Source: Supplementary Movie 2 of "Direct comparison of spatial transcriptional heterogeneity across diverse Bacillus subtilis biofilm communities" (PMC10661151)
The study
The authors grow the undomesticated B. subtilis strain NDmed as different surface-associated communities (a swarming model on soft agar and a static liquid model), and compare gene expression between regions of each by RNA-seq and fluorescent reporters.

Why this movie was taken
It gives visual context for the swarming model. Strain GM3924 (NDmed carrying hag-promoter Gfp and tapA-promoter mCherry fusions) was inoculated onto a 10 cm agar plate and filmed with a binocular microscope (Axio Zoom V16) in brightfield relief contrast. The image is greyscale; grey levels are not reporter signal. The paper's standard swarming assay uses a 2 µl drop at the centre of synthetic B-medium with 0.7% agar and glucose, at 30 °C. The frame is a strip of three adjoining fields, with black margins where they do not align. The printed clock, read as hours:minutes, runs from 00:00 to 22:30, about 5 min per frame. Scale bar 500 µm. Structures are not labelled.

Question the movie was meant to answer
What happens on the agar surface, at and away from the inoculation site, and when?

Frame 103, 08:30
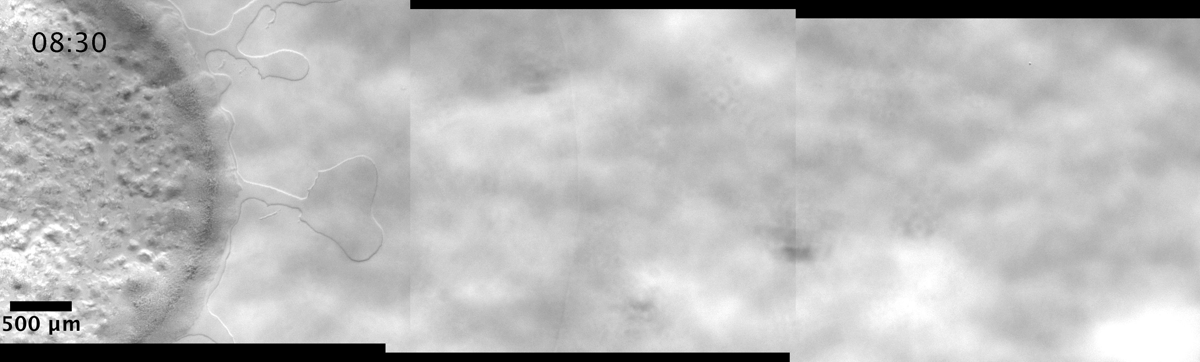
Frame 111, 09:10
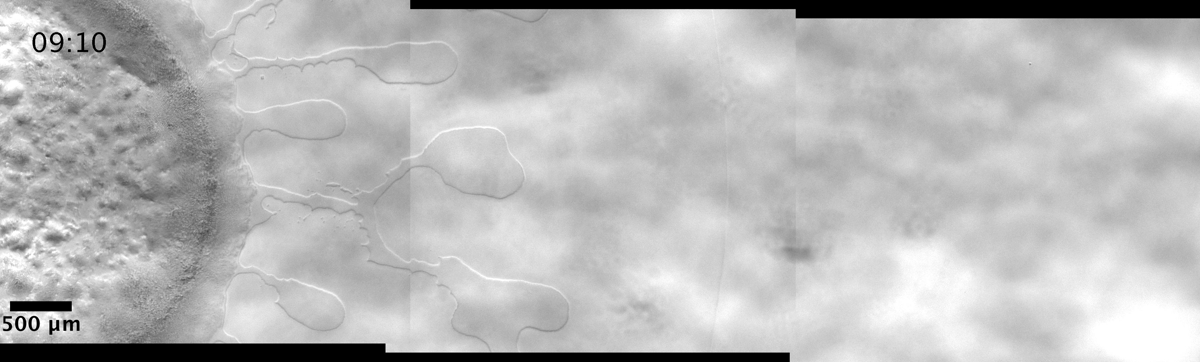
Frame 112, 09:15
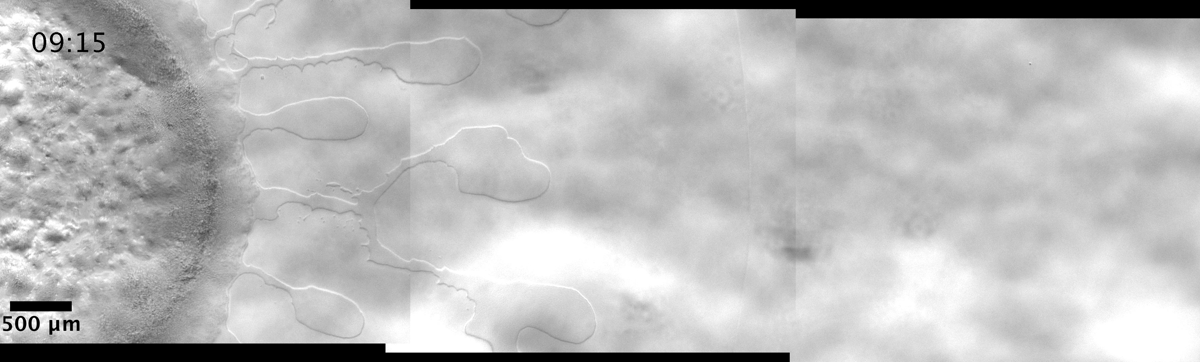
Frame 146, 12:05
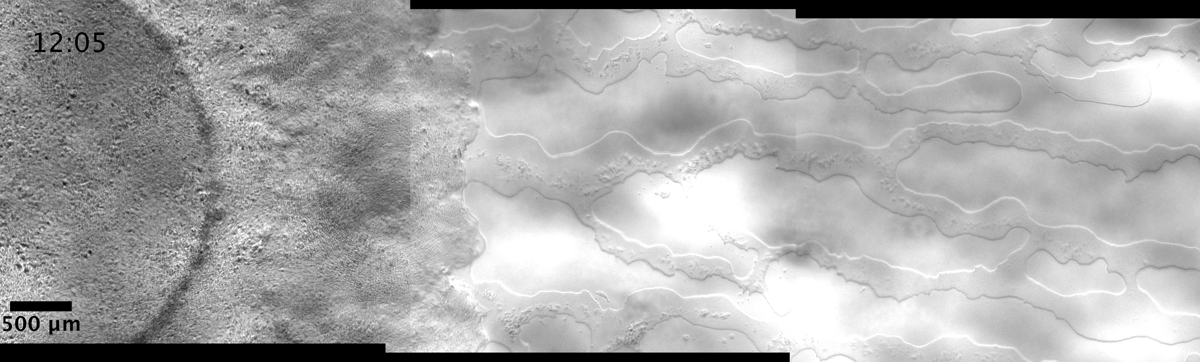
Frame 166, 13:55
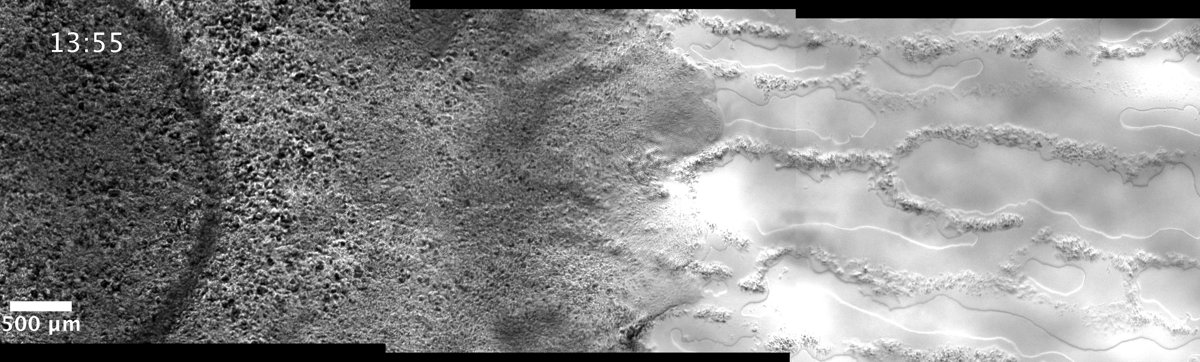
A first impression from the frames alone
The second wave stretches evenly, as if the whole layer makes its own area. The notes measured outward grain speed rising in proportion to distance from the drop's centre, with area doubling in about 1.5 h, while founder material streams across the old rim. An edge-fed swarm would not expand its interior like this. Inference: growth throughout the layer, liquid uptake, or both, drives the second wave, whereas the dendrites look like film transport. The two waves may therefore have different physical motors.

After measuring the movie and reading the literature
One swarm's dense sheet stretches nearly evenly, then stops
On the one plate where it could be measured, the dense bacterial sheet that follows the thin branches of a swarm gained area throughout, at about the same rate at every distance beyond the old drop edge (doubling in roughly 80-90 minutes), and then stopped moving from the centre outwards; why it does so was not tested.

What was not tested comes first. No division block, thickness measurement, constitutive reporter or mutant exists in these movies, and no second plate resolves flow inside the sheet. The cause is therefore open, and the motion is shown for one plate.

On that plate the stretching is real. I tracked texture between successive frames across the second wave. From frame 133 to 160, speed rises almost linearly with distance from the drop and falls to zero beyond the front. Behind the front and outside the old rim, 15 of 15 brightfield bins gain area at 0.42-0.54 per hour, and 14 of 15 fluorescence bins at 0.45-0.61. Founder material crosses the old rim and the front moves roughly with the material. An artificial edge-fed movie gives a motionless interior.

It is not perfectly even. From frame 100 to about 117 only the rim and a band outside it move; the founder layer is recruited inward, its centre last. The rim bin keeps an excess in 10 of 10 measurements, only partly explained by a fixed ring texture. The founder zone stretches in brightfield (10 of 10 bins) but its outer part hardly does so in fluorescence (5 of 5 near zero). Outer stretching is somewhat greater along the travel axis.

What pays for the area? Thinning or water alone should fade the sheet. In 4 of 4 parcels followed with the flow in Movie 3, total GFP rises 2.5- to 4.0-fold while area rises 2.4- to 3.7-fold. Against this, one parcel's darkness dips before recovering, a founder parcel gains no GFP at first, and in Movie 1 GFP at the centre halves. GFP reports the hag promoter, not mass. A 110-minute generation time from another strain would be too slow alone. Distributed growth with some water or thinning remains my best reading, at about 0.5.

The sheet then stops in order: founder zone by frame 163, about 3 mm further out by 172. tapA signal follows in 28 of 28 radius bins; reporter delay could explain this.

Movie 1, another plate, shows the sheet edge expanding at a similar relative rate, then slowing.

The source paper says multilayering spreads outward from the dendrite base; I found no kinematics, though Supplementary Fig. 14 was not viewed. PMC5296600 describes the same sequence without sheet flow; theory allows bulk expansion, while tracking in colony biofilms found edge growth. I call it a new case of a known kind.

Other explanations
1. Edge-fed advance only: predicts a static interior (synthetic); contradicted in 15 of 15 brightfield bins beyond the rim. About 0.03 for frames 133-160.
2. Passive thinning or surfactin-driven spreading as main cause: predicts 2- to 4-fold loss of signal per area. Not seen in 4 of 4 Movie 3 parcels, but temporary loss in one parcel's attenuation and the Movie 1 centre fit it. About 0.15.
3. Water uptake as main cause: same prediction and same evidence, unless reporter per cell rises. About 0.15.
4. Rim/coffee-ring source with a slow founder layer: fits start-up, rim excess (10 of 10) and fluorescence (5 of 5 bins near 0 inside the rim); cannot make the divergence from 220 to 560 px. Contributor about 0.4; sole source about 0.05.
5. Two layers, upper over slower deep cells: would explain the founder-zone disagreement between channels. Not testable without z-sections.
6. Drift, zoom, seams, repeated frames: rejected by static ground and controls.

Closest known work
Nearest opened: PMC5296600 (passages). Same kind of synthetic-medium swarm: dendrite burst, then multilayering spreading outwards from the base; replication mostly at tips, little at the mother-colony edge; 110 min generation time. What is left as new: the flow inside the later dense sheet and its arrest order.
PMC6491038 (opened, passages): theory with a bulk then an edge expansion regime for biofilms; swarms advance steadily with peripheral growth. Predicts the kind of behaviour, not in this sheet.
PMC9486643 (opened, passages): landmark tracking in 3610 colony biofilms finds lateral growth highest at the periphery and argues against swelling from within: the opposite result, in a different community.
PMC4613199 (opened, passages): bead PIV in a B. subtilis swarm; fast vortices, no distance-proportional expansion in the passages read.
Abstract only: PMC9200279, PMC7963483, PMC12106844, PMC6411370, PMC6613138, PMC12919038. The literature search was limited to open PMC titles and abstracts.

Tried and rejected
First parallel PIV failed for memory; rerun serially. Drift, zoom, seams and the clock jump rejected. The speed surge at frames 122-125 is in both channels; fast recruitment versus an acquisition gap unresolved. Static rim texture as sole cause of the rim excess: not enough. Automatic arrest-front speed (0.83 mm/h) discarded because of a spurious point at r=610; per-radius table used. Attenuation not used as a growth rate. Dendrite interiors are too featureless for PIV, so the two-motor claim was not tested. My earlier wording that the sheet does not fade was dropped because Movie 1's centre dims.

